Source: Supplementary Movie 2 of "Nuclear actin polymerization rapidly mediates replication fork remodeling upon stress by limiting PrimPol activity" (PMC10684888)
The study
The authors use live and fixed imaging of human cells to ask whether actin inside the nucleus polymerizes during DNA replication and under mild replication stress, and whether this matters for replication forks.

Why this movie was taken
It is a reference recording for the live probe and imaging setup, made in cells leaving mitosis, a situation already studied by others, for comparison with replicating cells. U2OS (human osteosarcoma) cells stably express nAC-GFP, an actin chromobody carrying a nuclear localization signal, which labels nuclear actin. No drug is mentioned for this movie. Single panel, greyscale; spinning-disk confocal, z-series at 0.3 µm steps over 12 µm, shown as a volume rendering. One frame every 20 s; the printed clock (h:min:s) runs from 00:00:00 to 00:19:40 over 60 frames. Clock zero is not defined relative to a mitotic stage. Scale bar 5 µm.

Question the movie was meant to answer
What does the nuclear actin signal look like in cells that have just divided, and does its pattern change over time?

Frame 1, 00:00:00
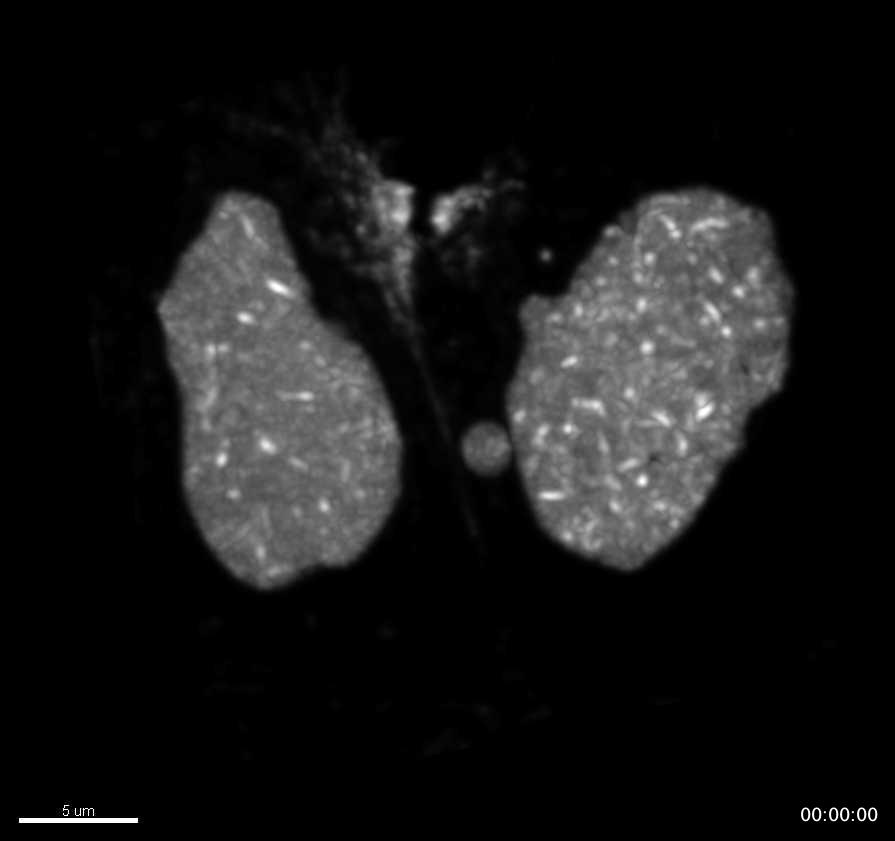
Two neighbouring U2OS nuclei, presumably sisters from a recent division, have closed, import-competent envelopes: each has concentrated nAC-GFP well above most of the cytoplasm. Actin enters nuclei with importin-9 and leaves through exportin-6, so a nucleus holds a monomer pool that formins and other nucleators can assemble; cofilin was long thought to enter with it, but recent binding work finds that importin-9 and cofilin compete for actin (PMC12860355). In other work on mammalian cells leaving mitosis, transient nuclear filaments formed in early G1 and supported nuclear expansion and chromatin decondensation, with cofilin-1 controlling their turnover (reviewed in PMC7052122). This recording asks whether the probe captures such assemblies and their changes over time.

Polymer already appears to be present. Short rods, mostly about 1 µm long, and compact foci stand out from a diffuse haze, which is probably unbound probe plus probe on monomers or unresolved filaments; some foci may be rods seen end-on. The right nucleus holds roughly twice as many structures as its neighbour, so the two are not matched in actin state, for reasons one frame cannot give.

The small round body beside the right nucleus also retains probe and is probably a micronucleus, though no DNA marker confirms it. The fibrous patches and thin strand between the nuclei are probably cytoplasmic actin at the daughters' contact, bound by probe left outside the nuclei.

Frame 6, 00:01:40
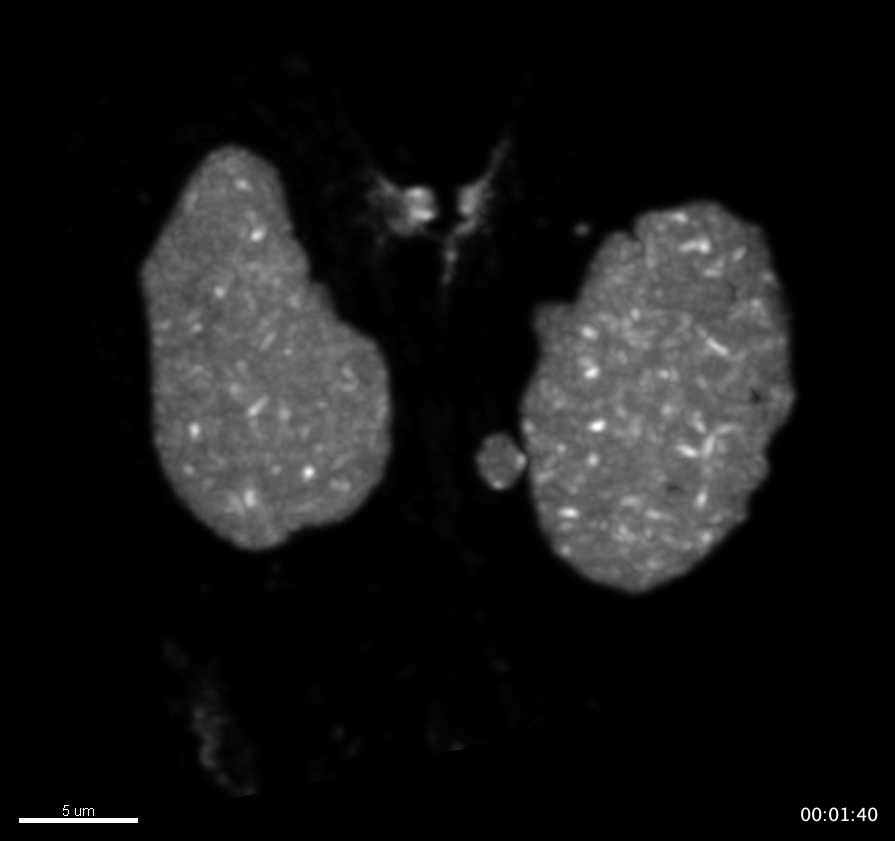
The nuclear actin population is mobile and remodels within tens of seconds, while some individual assemblies last longer. A rod near the middle of the left nucleus can be followed probably throughout the 100 s: it tilts one way, swings through upright, then tilts back without growing steadily. That suggests a short filament or bundle free to pivot within the chromatin mesh, perhaps tethered at one point. The bright rod at that nucleus's inner edge dims after about 40 s, through depolymerization, debundling or turning end-on; 20 s sampling cannot separate these.

The right nucleus still holds more rods, but its bright ones have fallen to about half their starting number. Net disassembly would explain this, while the left nucleus's count only fluctuates. Both nuclei also begin to enlarge: the left outline gains about 8% in area, mostly by widening, and the right about 4%. Growth by nuclear import fits, although flattening could contribute.

The probable micronucleus now has bright spots at its rim, possibly local polymer. Between the cells, the fibrous cytoplasmic signal fades, leaving two dense patches facing across a gap, possibly actin flanking the midbody.

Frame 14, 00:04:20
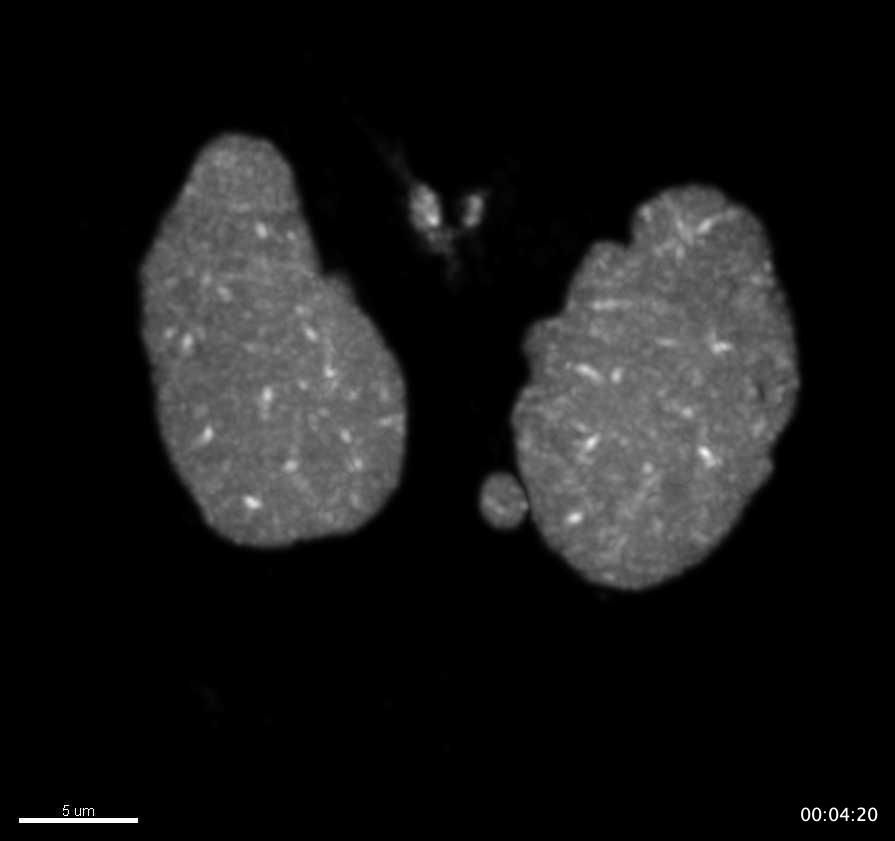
Part of the nuclear actin is now organised into longer, thinner assemblies, while the short rods keep changing. In the right nucleus, a line near the inner edge is a segment of about 1.3 µm at 00:03:20, spans about 4 µm only 20 s later, with a second strand running off below it, and persists at 00:04:20 with its far end faded. Elongation, end-to-end joining or bundling could produce it, as could an existing filament rotating into view. Thin, branched-looking signal also appears in that nucleus's upper lobe, perhaps crossing filaments. The left nucleus has a fine line near its inner edge too, and the sisters now look less different because the right has lost many bright foci.

Both nuclei are slowly expanding, with outlines about 3-5% longer and wider; flattening could contribute. The right one keeps its inner notches as it grows. Expansion alongside filament formation fits the early-G1 role known from other work but does not show that actin drives it.

The presumed midbody-flanking patches become more compact as their surrounding strands fade, perhaps as cortical actin is remodelled. The probable micronucleus slides about 1.5 µm along its neighbour.

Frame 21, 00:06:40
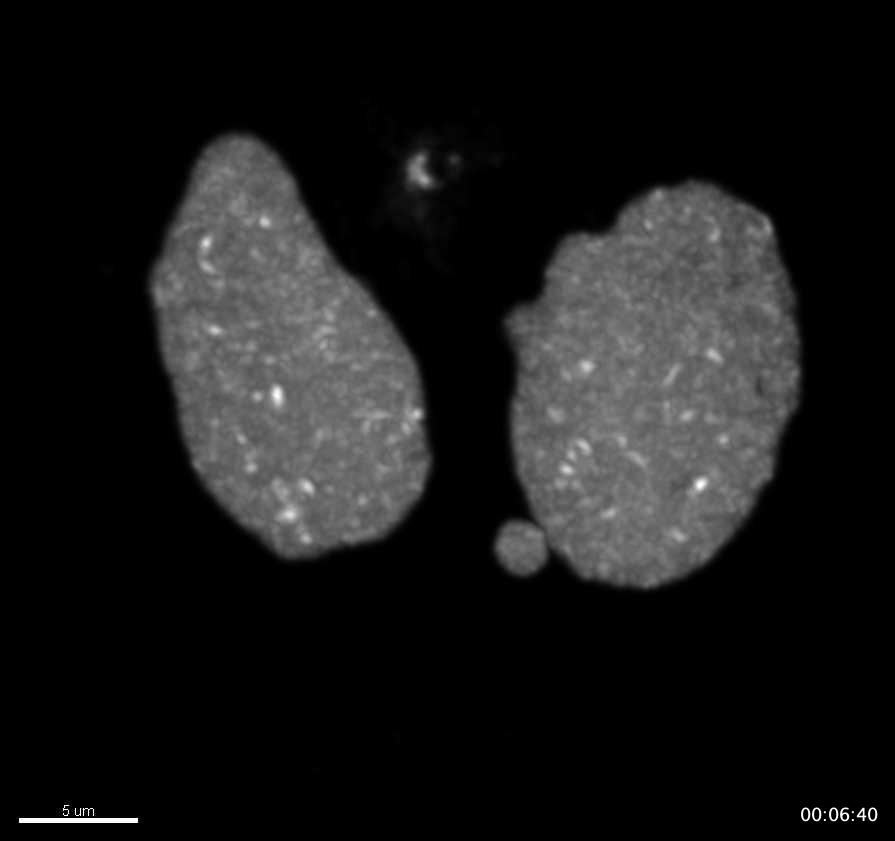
Most nuclear actin keeps turning over rapidly, and the longer assemblies seen last time prove short-lived, but one bundle stands out by lasting. The long line in the right nucleus breaks down to a short piece within 20 s and its branched-looking signal to a few spots, so they did not mark a lasting shift to longer filaments. By contrast, a bright assembly in that nucleus's lower outer region persists through the whole interval, changing between rod and spot. The left nucleus briefly holds many short rods around 00:05:20, then fewer by 00:06:00. Its central rod, if it is the same one, shrinks to a round spot at 00:05:00 and reappears about 1.3 µm long by 00:06:00, consistent with tipping end-on, though regrowth is possible. A curved assembly in its narrow end at 00:06:40 may be a bent bundle.

The right nucleus expands most, becoming about 8% wider as its inner notches become shallower, leaving one bulge; the left loses its shoulder with little growth. Continued nuclear import and chromatin decondensation could unfold them, but rotation or flattening may contribute.

The probable micronucleus slides another 2 µm and loses its internal bright spots. The presumed midbody patches draw closer and one nearly disappears, perhaps as the bridge narrows or turns.

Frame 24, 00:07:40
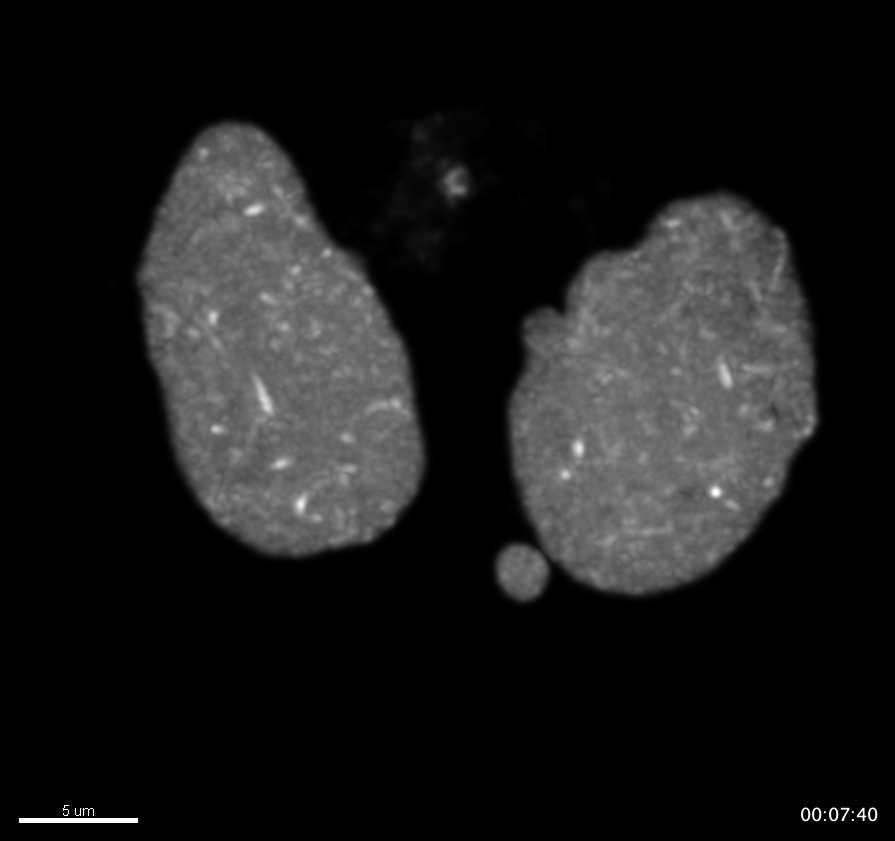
Nuclear actin can form much longer assemblies than the short rods, but only briefly. At 00:07:20 a thin, gently bent filament or bundle about 6 µm long runs from the right nucleus's upper lobe to its outer edge. By 00:07:40 only short segments lie there. Formin-driven growth could be fast enough to build it between frames, and cofilin severing could explain its loss, but end-to-end alignment and rotation into or out of view are also possible.

Other structures outlast it. A bright focus in the right nucleus's lower outer region survives the whole minute. The left nucleus's central rod, briefly kinked or split at 00:07:20, then becomes a straight rod nearly 2 µm long, by growth, joining or tilting. The curved assembly in that nucleus's narrow end is gone by 00:07:00.

The right nucleus's inner bulge rounds out and its notches deepen again, so the smoothing reported earlier was not steady. The single remaining presumed midbody patch drifts toward this nucleus.

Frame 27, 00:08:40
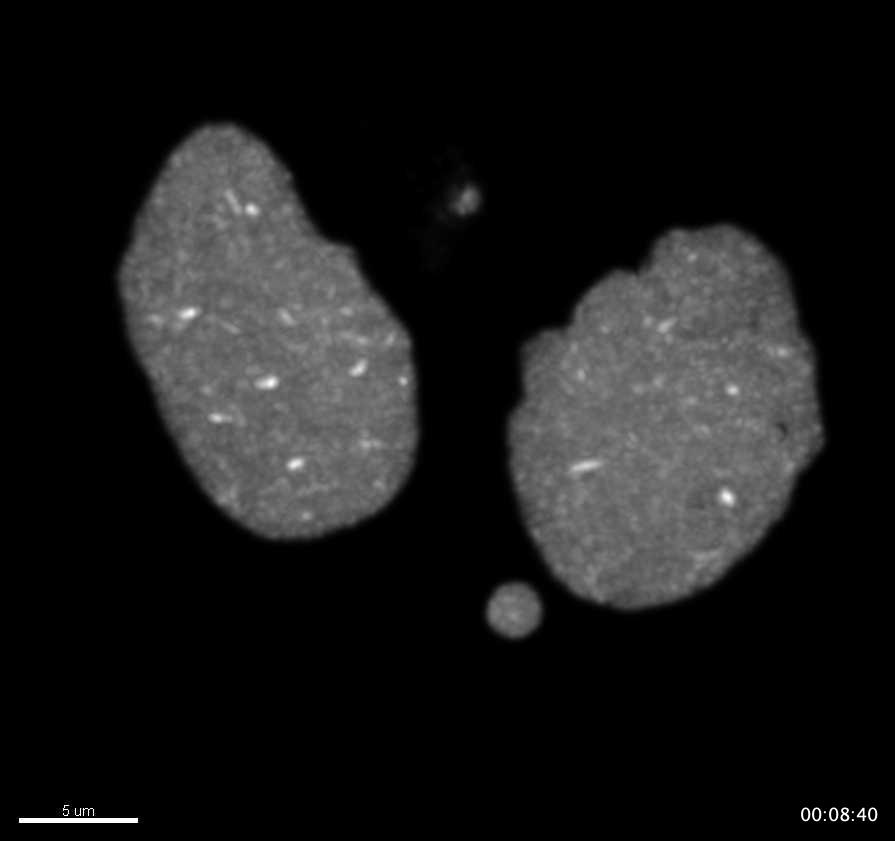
Nuclear actin shifts back toward short, compact assemblies, with fine filaments disappearing faster than bright rods. In the right nucleus the thin line along the upper outer edge is gone by 00:08:00, and in the left nucleus a curved filament at the inner edge is lost by 00:08:20. Severing or depolymerization would explain this, though thin filaments also drop below detection easily. The brighter structures are probably bundles, which have more mass to lose. The right nucleus's lower outer focus can be followed back to about 00:04:20, so it has now lasted more than four minutes. Near its inner edge, two neighbouring spots draw close, one brightens, and a single rod of about 1.4 µm lies there at 00:08:40; merging, or growth or tilting of one while the other fades, could produce it. The left nucleus's central rod, if the same one, shortens to about 1 µm and turns sideways.

Both nuclei become slightly shorter and wider, so reshaping or rotation is more evident than further expansion. The probable micronucleus briefly brightens along part of its rim at 00:08:00, then separates from its neighbour by about 1 µm, so any attachment is not tight.

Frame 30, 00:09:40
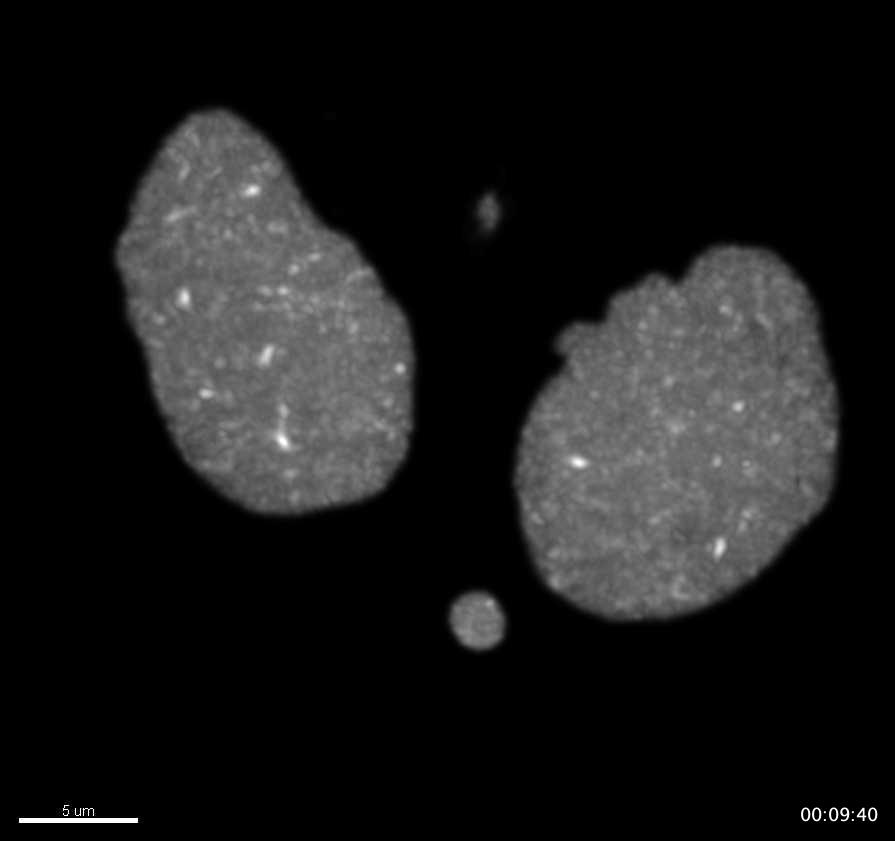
The right nucleus is turning, and its most stable actin turns with it. Over the minute its notches, a dark outer slit, the lower outer focus and the inner-edge rod all shift clockwise, by roughly 10-20° once the nucleus's own drift is allowed for. The two assemblies are therefore probably embedded in the nuclear interior, perhaps held by chromatin. Dynein and the perinuclear cytoskeleton, acting through LINC complexes, commonly rotate nuclei in other cells, but the driver is not visible here.

The inner-edge rod also shortens, then pivots independently, so it is held in place without being rigidly fixed. The outer focus, now followed for about five minutes, elongates into a short rod, by tilting or growth.

In the left nucleus several bright rods keep their relative places, while a faint line of about 2.5 µm appears only at 00:09:20, so bundles again outlast thin filaments.

One inner bulge sharpens into a knob, and the probable micronucleus drifts until it lies about 2 µm clear of its neighbour.

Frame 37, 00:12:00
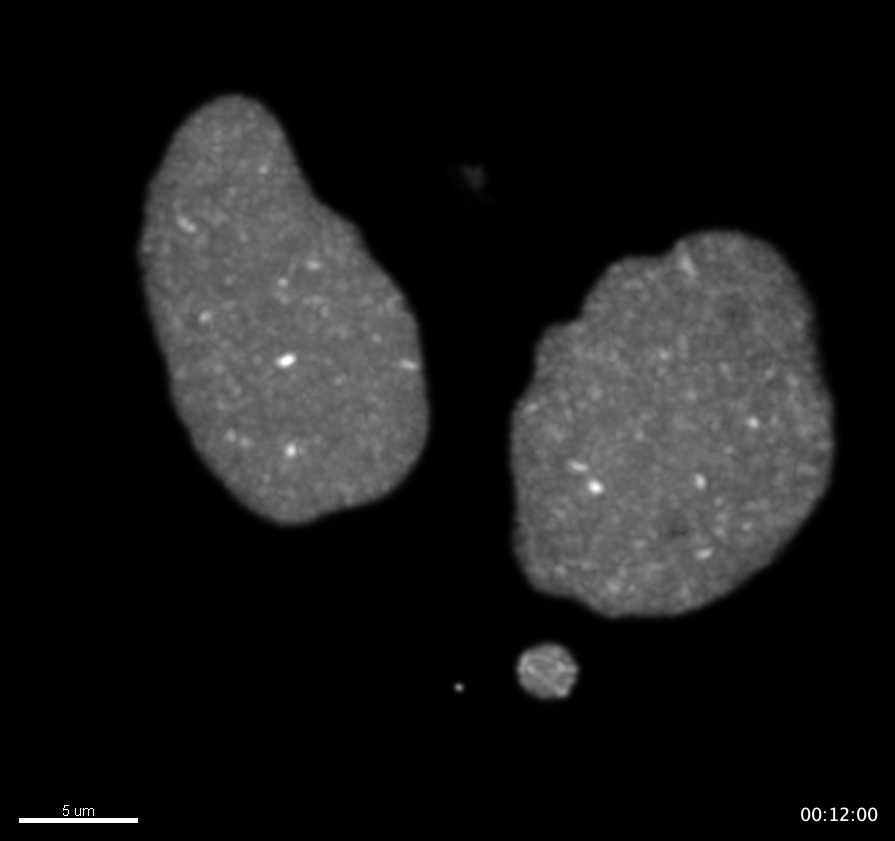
The nuclei pass through a brief phase of fine filaments and then return to compact assemblies, while the probable micronucleus forms a network of its own. Around 00:10:00-00:10:40, thin lines cross both nuclei, some near the left nucleus's inner edge; by 00:11:40 most are gone from that nucleus, leaving a few rods and foci. Its central rod survives, swinging from steep to nearly sideways, so it is probably a bundle that resists the turnover removing fine filaments.

The probable micronucleus looks almost uniform at 00:11:40, then is crossed by a mesh of bright lines 20 s later. It probably has its own actin and nucleators and can assemble filaments independently. Actin around its envelope, or existing filaments rolling into view, remain possible. Retained probe argues against gross rupture. It also travels about 3.6 µm around the right nucleus.

The right nucleus's knob flattens into a shoulder, and its landmarks no longer turn together, so the earlier clockwise rotation was not sustained.

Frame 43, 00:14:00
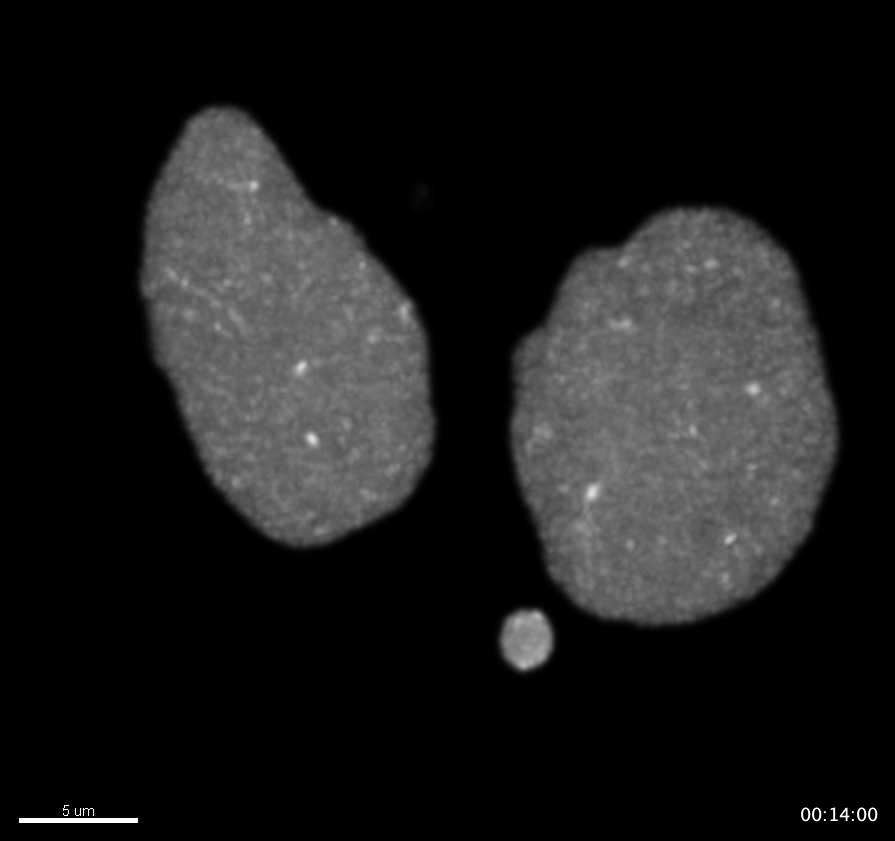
The probable micronucleus holds filamentous actin for about a minute and then returns to a nearly even signal, so the network seen at 00:12:00 was no lasting state. By 00:12:40 it has a bright rim around a darker centre, then mesh and rim together until 00:13:20 before fading. The image stamped 00:12:20 exactly repeats the one from 00:10:00, so nothing can be said about that moment, and a single episode fits as well as several. Local assembly followed by disassembly would explain it, but the rim strengthens the alternative that some actin lies on or around its envelope; rotation could also contribute. The body also brightens by nearly a fifth, consistent with continuing import.

In the main nuclei the fine population stays sparse. The left nucleus's two brightest rods persist while changing angle, as do the right nucleus's inner focus and lower outer rod, again suggesting stable bundles. Yet a beaded line of about 4 µm in the left nucleus at 00:14:00 shows that long assemblies can still form or come into view.

The right nucleus turns back counterclockwise: its outline and the line joining its two bundles both swing by about 13-17°, so the bundles again move with the nuclear interior. Its outline also gains about 9% in area and its lower margin smooths, consistent with renewed expansion, though tilting may contribute. The presumed midbody patch nearly vanishes.

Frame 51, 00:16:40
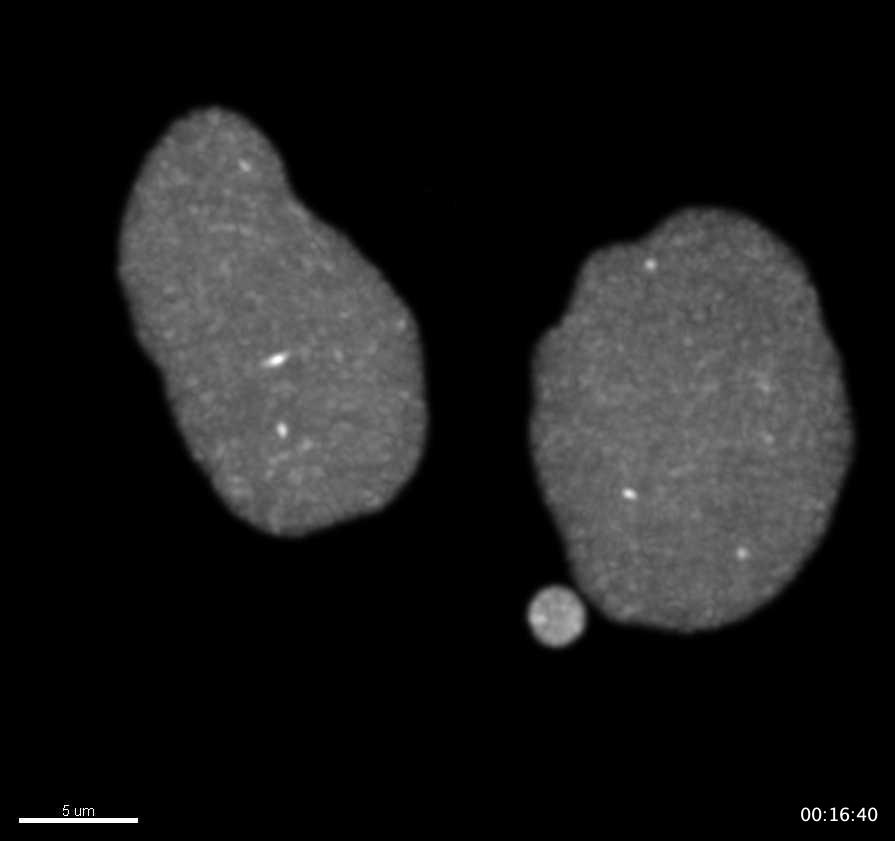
Nuclear actin is settling toward a few durable assemblies as the finer population thins. The left nucleus's beaded line is lost by 00:14:20. Short filaments then cluster near the outer edge of the left nucleus and the inner edge of the right one around 00:15:20-00:15:40, but largely fade by 00:16:20. By 00:16:40 each nucleus retains two prominent assemblies. Net disassembly fits best, perhaps as early-G1 remodelling subsides, though earlier bursts also faded. The diffuse haze dims by only 2-4% over this interval, so photobleaching is unlikely to account for most of the loss.

The survivors mostly change apparent shape rather than disappear. The right nucleus's inner rod, about 1.3 µm long at 00:14:20, is a compact bright spot by 00:15:00, while its lower outer assembly alternates between rod and spot. This favours bundles tipping end-on within the chromatin over repeated disassembly and regrowth.

Neither nucleus clearly expands, although the left one's waist deepens. The probable micronucleus moves back against its neighbour and rounds up, with only occasional rim spots and no renewed mesh.

